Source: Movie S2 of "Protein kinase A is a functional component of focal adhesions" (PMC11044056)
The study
The authors ask whether PKA is associated with focal adhesions, the junctions between matrix-bound integrins and the actin cytoskeleton, using cultured cells on fibronectin, fractionation, staining and a live biosensor.

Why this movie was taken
It follows a single adhesion in a living, migrating cell expressing PaxRAKS, a PKA activity sensor fused to paxillin. The sensor carries a GFP whose brightness responds to phosphorylation by PKA, and an mCherry as reference for sensor abundance. Both channels were recorded simultaneously by confocal microscopy. Colour is the GFP:mCherry ratio in a rainbow scale: cool colours are low ratio (low PKA activity), warm colours high ratio. The adhesion was cut out of the cell image, turned vertical and registered by ImageJ macros, so its position in the frame is not its position in the cell. Single panel, black background, no printed clock or scale bar. Frame interval, cell line (probably REF52 rat fibroblasts) and which end faces the cell edge are not stated for this movie.

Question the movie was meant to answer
What is the pattern of PKA sensor ratio within an individual adhesion, in space and over time?

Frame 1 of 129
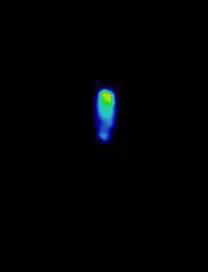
A focal adhesion is a plaque through which a migrating cell grips fibronectin: integrins bind the matrix outside, while talin, vinculin and paxillin link them to contractile actin bundles inside. In other work, such plaques assemble near the protruding edge, elongate under myosin tension, and are later remodelled or dismantled as the cell moves on. PKA, released from its regulatory subunits by cAMP and often held in place by anchoring proteins, can phosphorylate several adhesion and cytoskeletal proteins. Fusing the sensor to paxillin samples PKA activity in the plaque itself; the ratio reports the balance between PKA and opposing phosphatases, largely corrected for how much paxillin is there.

At the start, this adhesion is already elongated, as expected of a plaque under directional tension, and its PKA activity is polarised. The sensor ratio peaks just inside the broad end, declines along the body and is low in the narrow tail, apart from a slight rise at its tip. PKA is therefore probably activated, or less opposed by phosphatases, locally within a structure small enough for diffusion to blur differences. The low rim, and part of the fall along the narrowing tail, may reflect weak signal where the plaque is thin. A matching plaque in the companion whole-cell movie lies on the cell's flank with its broad end outward, so the high end probably faces the edge, where PKA is also active in other migrating cells (PMC3197526).

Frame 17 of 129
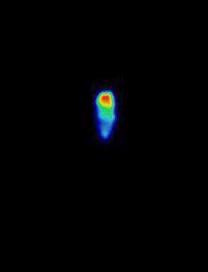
PKA signalling in this adhesion rises and falls while keeping its polarity. The ratio at the broad end climbs over the first few frames, drops back around frame 9, then recovers. Around frames 12 to 14 the high zone extends into the mid-body and the tail rises modestly; at frame 15 the tail fades almost completely while the broad end stays high, and by frame 17 the high ratio is again confined to a small core near the broad end. The peak never moves to the tail, which supports a persistent local bias in PKA activity.

For the ratio to fall, phosphatases must reset the sensor in place, or phosphorylated paxillin must leave and be replaced by unphosphorylated molecules; paxillin turns over quickly in adhesions in other work. Bursts of cAMP or anchored PKA acting against these processes could probably produce such swings. They show no clear rhythm here, and focus or background changes could contribute. The plaque neither grows nor disassembles clearly, so these swings do not require wholesale remodelling.

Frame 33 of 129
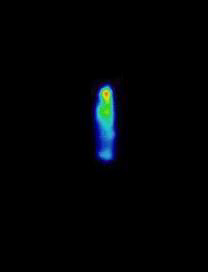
The adhesion lengthens while its strongest PKA signalling stays near the original broad end. Paxillin sensor appears faintly beyond the old tail at frames 24 to 25 and clearly at frame 26; after some retraction and recovery, the plaque at frame 33 is about 60% longer than at frame 17. In the companion whole-cell movie the narrow end advances while the broad end hardly moves, with no neighbouring plaque at the tail to merge with. Myosin tension or actin flow along the attached bundle probably drives this one-ended assembly, although changes in the outline could exaggerate the step at frame 26.

The gradient nearly flattens at frame 20, when a moderate ratio fills most of the body, so polarity is less constant than I first suggested. It does so just after a burst at frame 18. A second burst fills the broad half at frames 23 to 25 and contracts to a small core by frame 33, with a weaker mid-body zone. The added tail is mostly low by then, apart from a slight rise at its tip, so recruiting paxillin does not by itself bring high PKA activity. The plaque did not elongate clearly after the frame 18 burst, so a burst need not trigger growth.

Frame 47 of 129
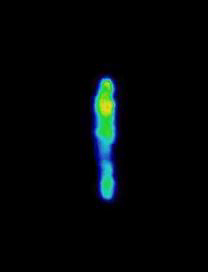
The adhesion now switches PKA signalling between more than one site. The peak shifts from beside the original broad end into the body (frame 35), then the ratio falls along the whole plaque at frame 36, to its lowest so far in this interval. It recovers as two foci (frames 38 and 40), becomes strongest in the body (frame 42), returns toward the end (frame 45), then leaves only a moderate zone in the upper body at frame 47. This corrects my view of one hotspot anchored near the end: the bias favours that half, but its peak relocates. A shared fall in PKA input or a measurement dip could explain frame 36; separate anchored PKA pools, or local differences in phosphatase activity or paxillin exchange, could probably explain the relocation. Imperfect registration might add some apparent movement.

The plaque also lengthens by about 60%, with its largest step between frames 41 and 42, and its distal part becomes a swelling beyond a narrow, low-ratio neck. The companion whole-cell movie shows the narrow end advancing in steps, with faint sensor ahead of it and no second large plaque joining, so growth at that end fits better than fusion of two mature adhesions. By frame 47 the swelling reaches a moderate ratio, so the added tail does not remain low.

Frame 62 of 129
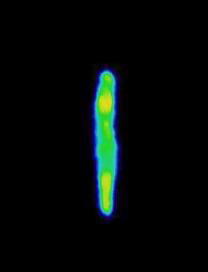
PKA signalling surges in the original broad end, fades, then rises at both ends together. After a lull at frame 49, a burst peaks near the broad end at frame 52 while the neck and distal tail stay low. This contrast argues against a uniform cell-wide cAMP rise or focus change as the sole cause, favouring local PKA activation or local loss of phosphatase opposition. The burst weakens without travelling visibly down the plaque. The distal zone recovers to a moderate ratio by frame 57, eases at frame 59, and jumps at frame 60, in the same image as a second broad-end surge. By frame 62 the broad end itself has fallen, leaving a focus farther into the body, while the distal zone stays high and nearly matches it. A shared input could therefore start the rise, with each end then decaying at its own rate. The distal segment can support high PKA activity for more than one image.

The neck fills from about frame 53, making the plaque more continuous, and after a brief shortening it ends about 20% longer than at frame 47, with a large step between frames 59 and 60. Further paxillin recruitment has probably consolidated the newly assembled distal part, although segmentation may exaggerate the step.

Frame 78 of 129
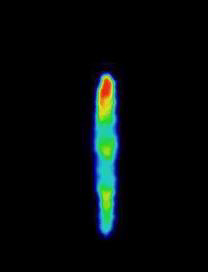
PKA signalling now works in three zones along the adhesion, near the original broad end, in mid-body and in the distal segment, separated by low-ratio stretches. The distal activity seen at frame 62 has gone by frame 63, when most of the plaque falls to a low or moderate ratio apart from a small focus at the broad end. A distal zone is back by frame 65, fades at the tip by frame 71 and returns strongly at frames 74 to 75. The broad-end region surges at frame 71 and stays high to frame 74. At frame 75 its peak drops and sits farther into the body while the other two zones strengthen; at frame 77 this reverses, with a very strong zone just inside the broad end that moves close to the end at frame 78.

These opposing changes further weaken a uniform cell-wide rise or focus drift as the main cause. Separately regulated PKA–phosphatase pools are probable; competition for shared cAMP or PKA is possible, but one exchange cannot show it. The plaque looks about 10% longer, but the companion whole-cell movie shows no matching growth, so registration or outline changes probably account for it. It remains physically continuous across the low-ratio gaps, so breakup of the plaque does not explain the separate zones.

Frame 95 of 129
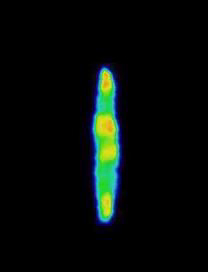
PKA signalling briefly loses, regains and again loses its dominance at the original broad end, then becomes active across the whole adhesion as several separate foci. The broad-end peak holds through frame 84 and drops by frame 87, while the upper body becomes moderately active. By frame 89 the distal half is low. The broad end then surges again at frame 90, while the lower body stays low, so its activity can return within one image step without the rest of the plaque. Activity rises along nearly the full plaque by frame 92, and by frame 95 it resolves into four zones, with the upper body now rivalling the broad end and the distal tip well above its frame 89 level.

The joint rise at frame 92 suggests that a shared input, perhaps cAMP or a fall in phosphatase activity, also acts on the local pools, although a focus or background change could contribute. Anchored PKA or local phosphatases could then sharpen it into foci.

The plaque seems to shorten by about 14% by frame 87 and then largely recover, but the companion whole-cell movie does not show that shortening. The outline probably changes more than the adhesion does, so the broad-end drop cannot be tied to paxillin loss.

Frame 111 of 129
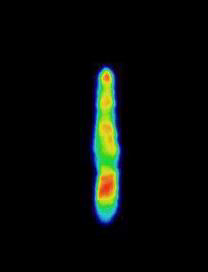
PKA signalling in this adhesion returns to its old polarity, then briefly reverses it. The broad end rebuilds its dominance by frames 98 to 100 and largely holds it through frame 108. The distal segment is only moderate at frames 96 to 98, flares as two small foci on opposite flanks at frame 99, and is again moderate at frames 101 to 104. By frame 110 the body and distal segment are both fairly active, and at frame 111, one image later, the distal segment surges to the strongest and largest zone of the plaque as the broad-end zone shrinks to a small focus. The bias I called persistent is therefore a preference that can be overturned. The mid-body is also active and the plaque as a whole reaches its highest mean ratio so far, so a shared rise may contribute; the size of the distal surge still favours local PKA activation or weakened phosphatase opposition.

The plaque shortens by about 10% up to frame 106, as it also does in the companion whole-cell movie, then regains its length, mostly distally. Distal regrowth appears here from frame 107 but is not clear in the companion movie by frame 111, so its order relative to the surge is unsettled. The extended tip stays low, perhaps because newly recruited paxillin is not yet phosphorylated, or because signal is weak at the edge.

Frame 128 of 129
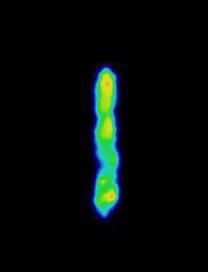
PKA signalling keeps shifting between the two ends and the upper body instead of settling. The distal surge has weakened by frame 113, so the reversal was brief. The broad end peaks at frame 117 and drops by frame 119, and at frame 120 the upper body is the strongest zone. The mid-body falls by frame 122, but at frame 123 the broad end surges again and the distal segment rises with it. The broad end fades by frame 125, the distal segment edges ahead at frame 126, and by frame 128 neither end clearly dominates. Phosphatases probably reset the sensor between bursts of PKA input, although exchange for unphosphorylated paxillin would look similar, and bursts seen in one image could include measurement fluctuation.

A low-ratio stretch recurs between body and distal segment, near the former neck: it is present at frame 113, largely fills at frame 114, reopens by frame 116, fills at frame 123 and reopens by frame 125. That junction may often hold less active PKA or more phosphatase, but it is not a fixed barrier. Within the distal segment, activity lies on one flank at frame 125, is central at frame 126 and sits on the other flank at frame 128, near the resolution limit.

The plaque shortens only about 5%, so loss of the adhesion does not explain these swings.

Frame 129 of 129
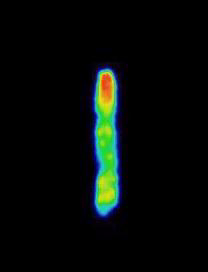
PKA signalling surges at the original broad end within a single frame interval, restoring the strong polarity that was absent at frame 128, as it did around frame 123. The sensor ratio there rises from moderate to high and grades down into the upper body. The mid-body zone meanwhile weakens into small foci, and the distal segment trades its small, strongly active focus for a broader, moderate zone. The low-ratio junction between body and distal segment partly fills, so it is not a lasting gap in PKA activity.

The plaque keeps almost the same length and outline, so the surge needs no visible growth. Local PKA activation, or a local loss of phosphatase opposition, probably drives it, since a uniform rise or focus change would not also weaken the mid-body. With no later frame, its duration is unknown and a measurement fluctuation cannot be excluded; earlier surges here faded within one or two recorded images.

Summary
A focal adhesion couples fibronectin-bound integrins to contractile actin, and paxillin exchanges through it. PaxRAKS reports the local balance between PKA and opposing phosphatases. At frame 1 this adhesion is short and polarised, with PKA activity highest near its broad end, which probably faces the cell edge. That activity rises and falls by frame 17, nearly evens out at frame 20, and bursts at frames 18 and 23 to 25. From about frame 26 the plaque lengthens at its narrow end, gaining a distal segment beyond a narrow neck by frame 47 and reaching nearly three times its starting length by frame 62. Later length changes are small, and several are absent from the companion whole-cell movie. PKA activity meanwhile breaks into several zones: strong distal activity appears at frame 60, three zones at frame 78 and four at frame 95. The distal segment briefly dominates at frame 111. The broad end surges again at frames 117, 123 and 129, with lulls between. Locally regulated pools of PKA and phosphatase probably produce this pattern.

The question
PKA activity within this adhesion is uneven in space and changes over time. It favours the outer, broad-end half in nearly every image, but the peak also moves into the body (frame 42), splits into foci (frames 38, 78, 95) or reverses to the distal segment (frames 111, 126). Broad-end bursts usually fade within one or two distinct images, with no regular rhythm. Every third displayed frame repeats its neighbour, so the real sampling is coarser than the frame count, and some brief bursts could be measurement fluctuation. Zones can change in opposite directions (frames 75–77, 128–129), and other large adhesions in the companion movie do not fluctuate in step with this one; both argue against a uniform signal or focus change as the main cause. The movie answers clearly that the sensor ratio is heterogeneous and dynamic, but only partly for PKA itself: it shows one adhesion, with no phosphorylation-dead control, PKA inhibition or time scale.

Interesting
First, the sensor ratio along the body is generally higher in the enlarged plaque (frames 78, 111, 129) than at frames 1 and 33, while the average over the cell's other adhesions stays nearly flat. Maturation or tension might recruit or activate PKA. Confidence is low to moderate, because larger adhesions across the cell also show higher ratios, as they would if a thicker plaque simply gave more signal over background. Test it with a phosphorylation-dead sensor, and by lowering myosin tension while imaging.

Second, a low-ratio stretch recurs near the former neck (frames 113–128), although it fills at frames 114 and 123 and partly at 129. The companion movie shows the distal part growing from the narrow end, not a second large plaque fusing, so older and newer parts of one plaque may keep different signalling. Confidence is low. Tagged anchoring proteins or photobleaching could reveal different PKA pools or paxillin exchange.

Third, growth and PKA activity are not tightly linked. New tail is mostly low in ratio (frame 33), bursts occur without clear growth (frame 18), and the order of distal regrowth and the surge near frame 111 is unsettled. Paxillin may join before PKA phosphorylates it. Confidence is low from one adhesion. Cross-correlate length and ratio across many adhesions, then perturb PKA locally with light.

